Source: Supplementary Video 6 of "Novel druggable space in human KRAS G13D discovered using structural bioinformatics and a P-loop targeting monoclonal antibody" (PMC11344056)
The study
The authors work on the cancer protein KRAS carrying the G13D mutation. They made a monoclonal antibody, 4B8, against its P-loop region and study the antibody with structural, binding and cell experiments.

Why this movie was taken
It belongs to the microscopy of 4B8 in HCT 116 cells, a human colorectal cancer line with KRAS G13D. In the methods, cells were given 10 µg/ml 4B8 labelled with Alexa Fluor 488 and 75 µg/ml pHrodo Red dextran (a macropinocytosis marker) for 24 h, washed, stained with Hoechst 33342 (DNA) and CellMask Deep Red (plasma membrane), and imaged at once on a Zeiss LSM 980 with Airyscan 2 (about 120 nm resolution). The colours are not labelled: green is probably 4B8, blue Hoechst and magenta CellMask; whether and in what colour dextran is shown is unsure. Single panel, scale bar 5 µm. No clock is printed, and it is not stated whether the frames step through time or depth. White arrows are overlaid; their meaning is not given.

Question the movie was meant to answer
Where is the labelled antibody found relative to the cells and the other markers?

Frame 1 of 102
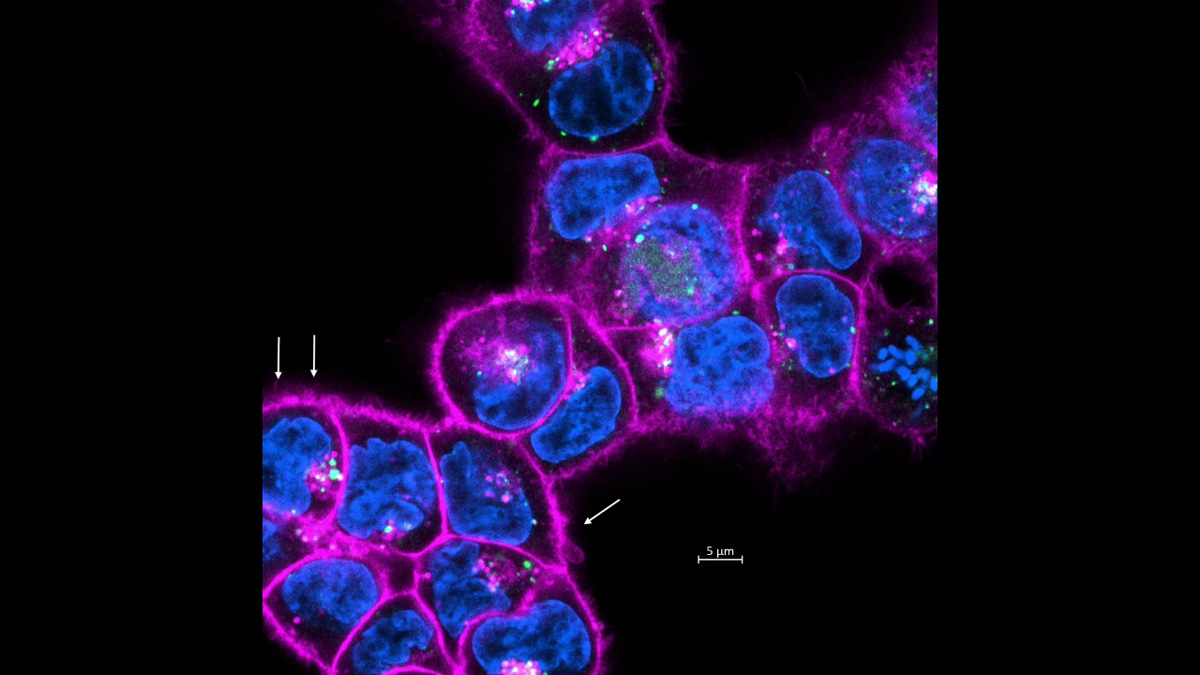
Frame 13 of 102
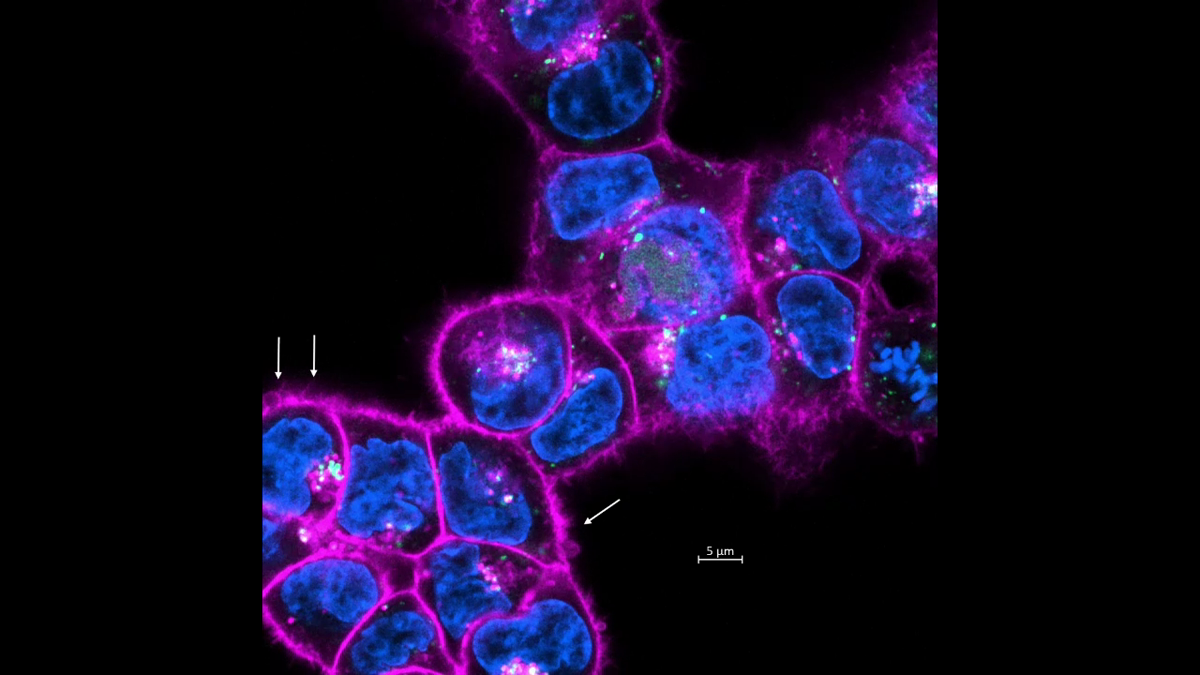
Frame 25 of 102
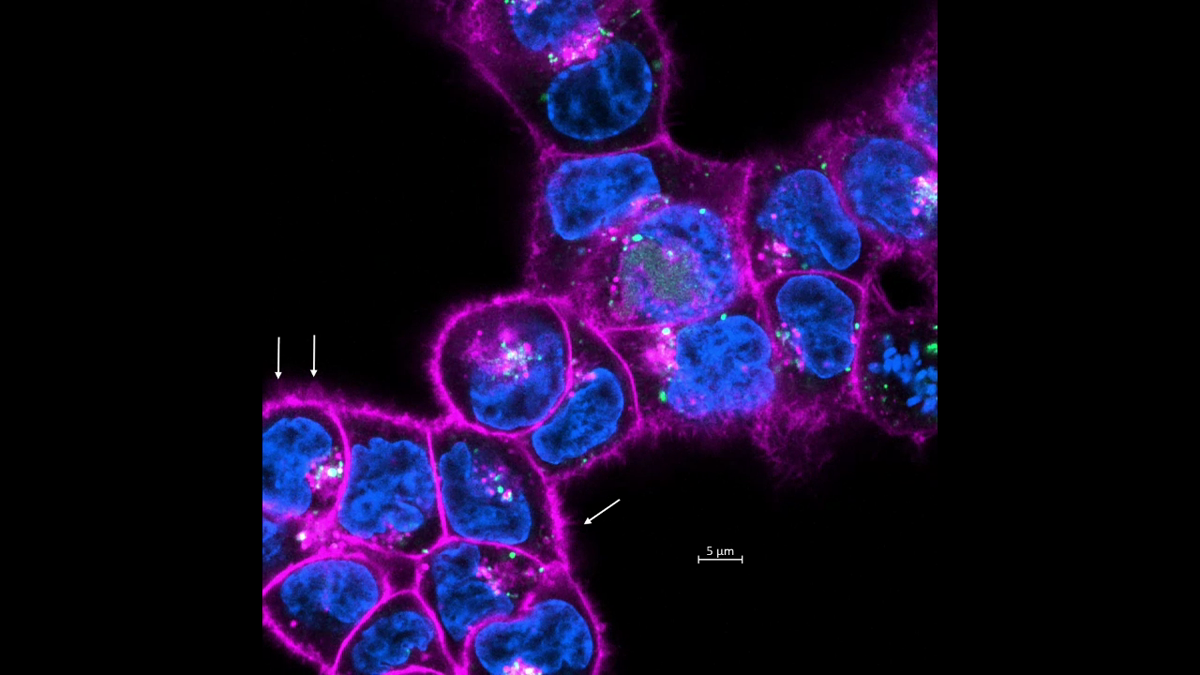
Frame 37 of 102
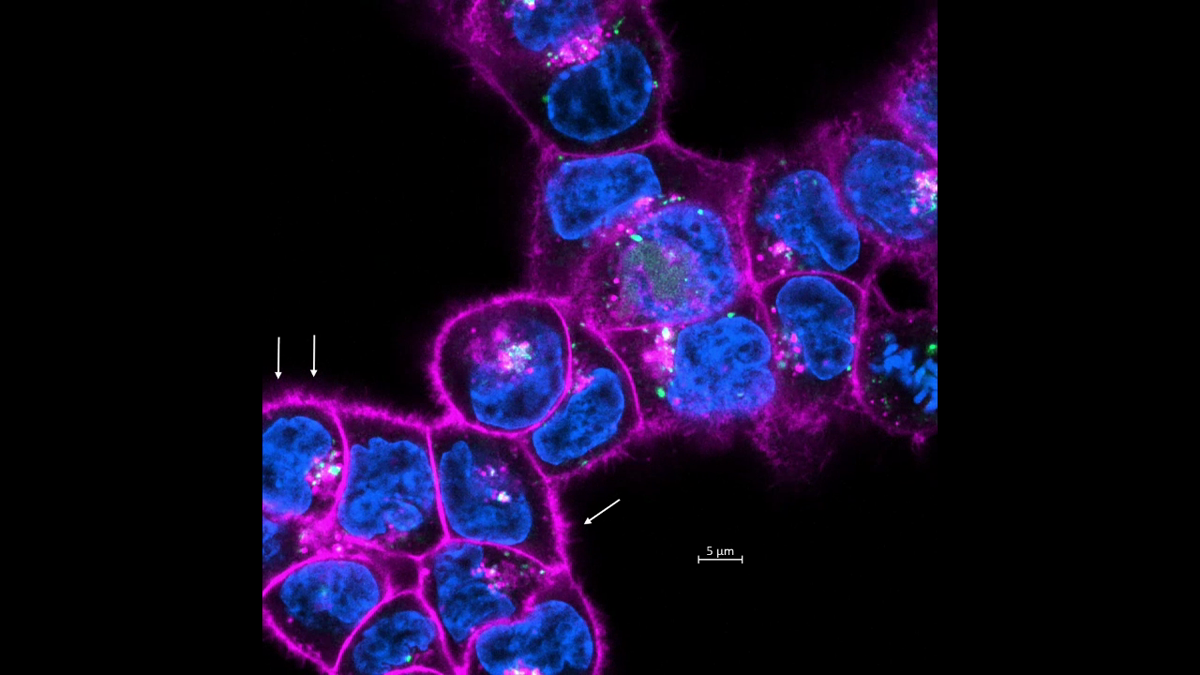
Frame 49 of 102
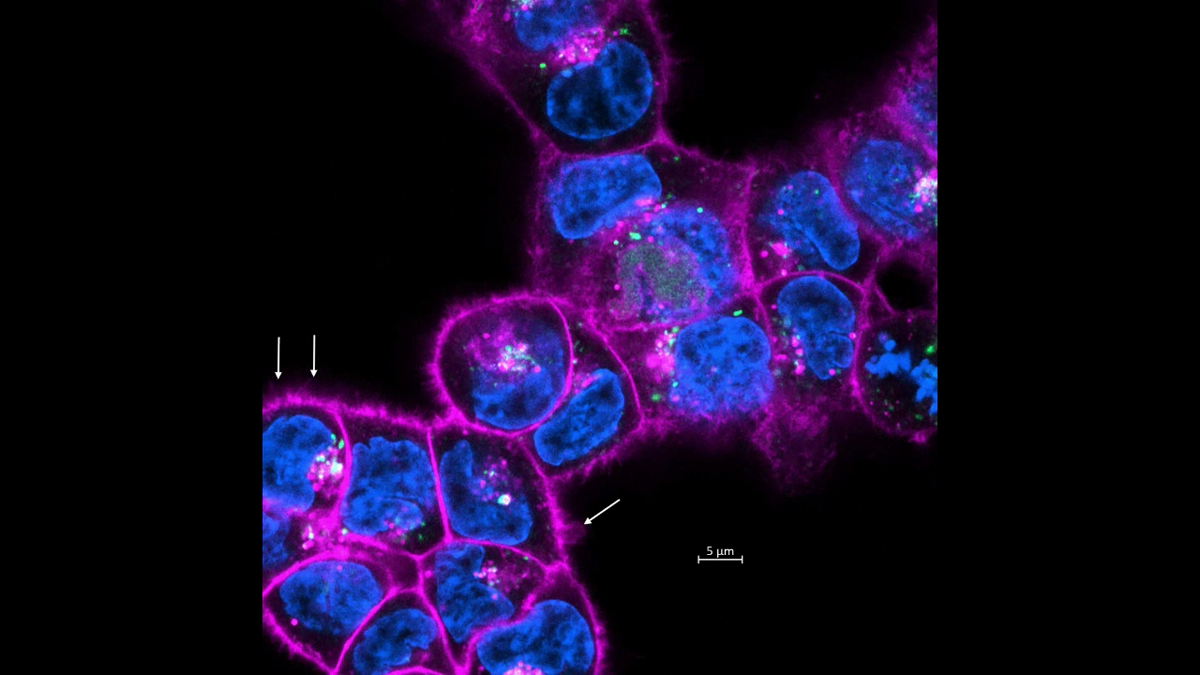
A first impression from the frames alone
Grainy domain in the probable 4B8 channel, embedded in a nuclear outline and partly edged by membrane dye, may be an engulfed body or cytoplasmic pocket. Seen: one nucleus, and no other in the field, holds a diffuse granular patch (noted as about 12 by 9 µm). It persists through the movie. Hoechst there is about half that of the same nucleus elsewhere. A curved line of CellMask signal runs along and into its lower-left side, and later (about 49-97) the brightest Hoechst lies mostly as a cap on the opposite side. The puncta move but this texture stays. Inference: a membrane edge with a displaced nucleus fits an engulfed body, a large degradative compartment or a cytoplasmic indentation better than antibody free in nucleoplasm. Autofluorescence, including lipofuscin-like material, is possible. If it is antibody, this would be its only extended, non-vesicular pool in the field.

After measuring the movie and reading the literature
A green-hazed body cups one cell's nucleus
In one of about 20 cells, a large folded body with membrane dye at its edge dents the nucleus and carries an even green haze found in no other nucleus; a swallowed, dying neighbour cell is the likeliest of several explanations, but neither that nor the nature of the green can be tested in this movie.

What cannot be tested comes first. This is one cell in one plane, with no depth, no organelle markers and no control without labelled antibody. Engulfment, and whether the green is antibody, are therefore inferences.

The observation itself is solid. In 1 of about 20 segmented nuclei a green haze covers 77-84 µm²; the next largest green area over a nucleus is a 16-19 µm² vesicle cluster. The hazy body measures about 12 by 9 µm. Its core reads 84 falling to 56, while the same cell's cytoplasm reads 2-5. The movie has 17 true exposures, and the fine grain persists across them: correlation 0.64 between neighbours and 0.40 from first to last, against a null near 0.2. Moving clusters keep part of their texture too, so the grain's even contrast distinguishes it better than its persistence.

Two of the reader's details change. Hoechst in the body is about one fifth of the nucleus, not half. Membrane dye edges most of the body and a fold in it, not just one side. The nucleus goes from nearly a ring to a crescent, but focus drift contributes: two neighbouring nuclei shrink by 6-8% and grazing membrane appears.

The likeliest explanation, at about 40%, is a dead or degrading neighbour cell lying in a dent of the nucleus. Adherent HCT116 cells do this spontaneously, and crescent nuclei go with it. Several facts weigh against it. There is no halo or inner nucleus. The interior membrane dye equals the cell's own cytoplasm. And a second nucleus has a Hoechst-poor pocket filled with ordinary vesicles, so dents alone mean little. Debris outside the cell, a large degradative compartment, or packed cytoplasm remain open. Free antibody in nucleoplasm is unlikely.

I withdraw one argument. The body's fading first looked special, but two vesicle clusters fade similarly, so it does not point to autofluorescence.

The paper's text does not mention the body, and Figs 1-4 do not show this experiment. Figs S3-S4 do, but could not be displayed. One practical point follows. The authors read green within nucleus masks as escaped antibody. In a mask I built on this movie, the body is about 5% of the area and 20-27% of the green. Whether this field was used is unknown, and one cell would hardly move their rank test.

Nearest known work is entosis in HCT116 (PMC5505699). What would be new, an antibody pool in such a body, is unproven.

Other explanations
1. Debris or a corpse outside the cell, above or below, pressing on the nucleus: about 20%. For: single plane, focus drift towards grazing membrane. Against: Hoechst almost rings the body early on; not decisive.
2. Large degradative or autophagic compartment of the cell itself: about 18%. For: the neighbouring vesicle-filled pocket in nucleus 10, rim signal. Against: low contrast and 12 µm size, unlike three measured clusters.
3. Organelle-packed cytoplasm in a nuclear dent: about 15%. For: CellMask equals own cytoplasm; nucleus 10 shows dents occur. Against: own cytoplasm green 2-5 against 56-84.
4. Antibody free in nucleoplasm, or giant nucleolus: about 4%. Against: membrane-edged, Hoechst-poor, absent in the other about 19 objects.
5. Display, codec or noise: about 3%. Against: persistent texture, uniqueness under one lookup.
Alexa 488 or autofluorescence cuts across 1-3 and is undecided; fading does not separate them.

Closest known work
Nearest: PMC5505699 (opened, passages): mitosis-driven entosis, including adherent HCT116 under basal conditions. Same: cell line, culture state, candidate structure; CellMask and Hoechst used. Differs: engulfment is filmed; no labelled antibody. Left as new: only a possible antibody haze in such a body, and its effect on a nucleus-masked signal; both untested.
PMC5624876 (opened): entosis stages in adherent A431 and MCF7, 1.5-2% of cells, crescent nuclei, irregular late inner cells; no antibody.
PMC10907354 (opened): review, crescent nuclei, colorectal tumours.
PMC7822940 (opened): entotic vacuole pH; no antibody.
PMC11239883 (opened): cytoplasm internalised into hepatocyte nuclei, DNA-free vesicles with lamina; different cells and cause.
PMC10624656 (abstract only): autofluorescence confounding antibody signal in microglia.

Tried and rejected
Fading as a mark of autofluorescence: withdrawn. My first comparison was with puncta summed over the field (545 to 526), but individual clusters also fade: round-cell cluster 110 to 81, cluster below the body 88 to 63, body 82 to 57; others are flat (37 to 43), fall less (88 to 73) or rise (76 to 111). Saturation is only 2-3% of green pixels.
Shot noise: rejected by texture persistence. Hoechst bleed into green: rejected by the green/Hoechst ratio. Body Hoechst near 60: corrected to 31. Body growing: area does not rise. First area of about 124 µm² merged with a vesicle cluster. Dextran: not testable. Video 7 automatic detection: spoiled by overlays.

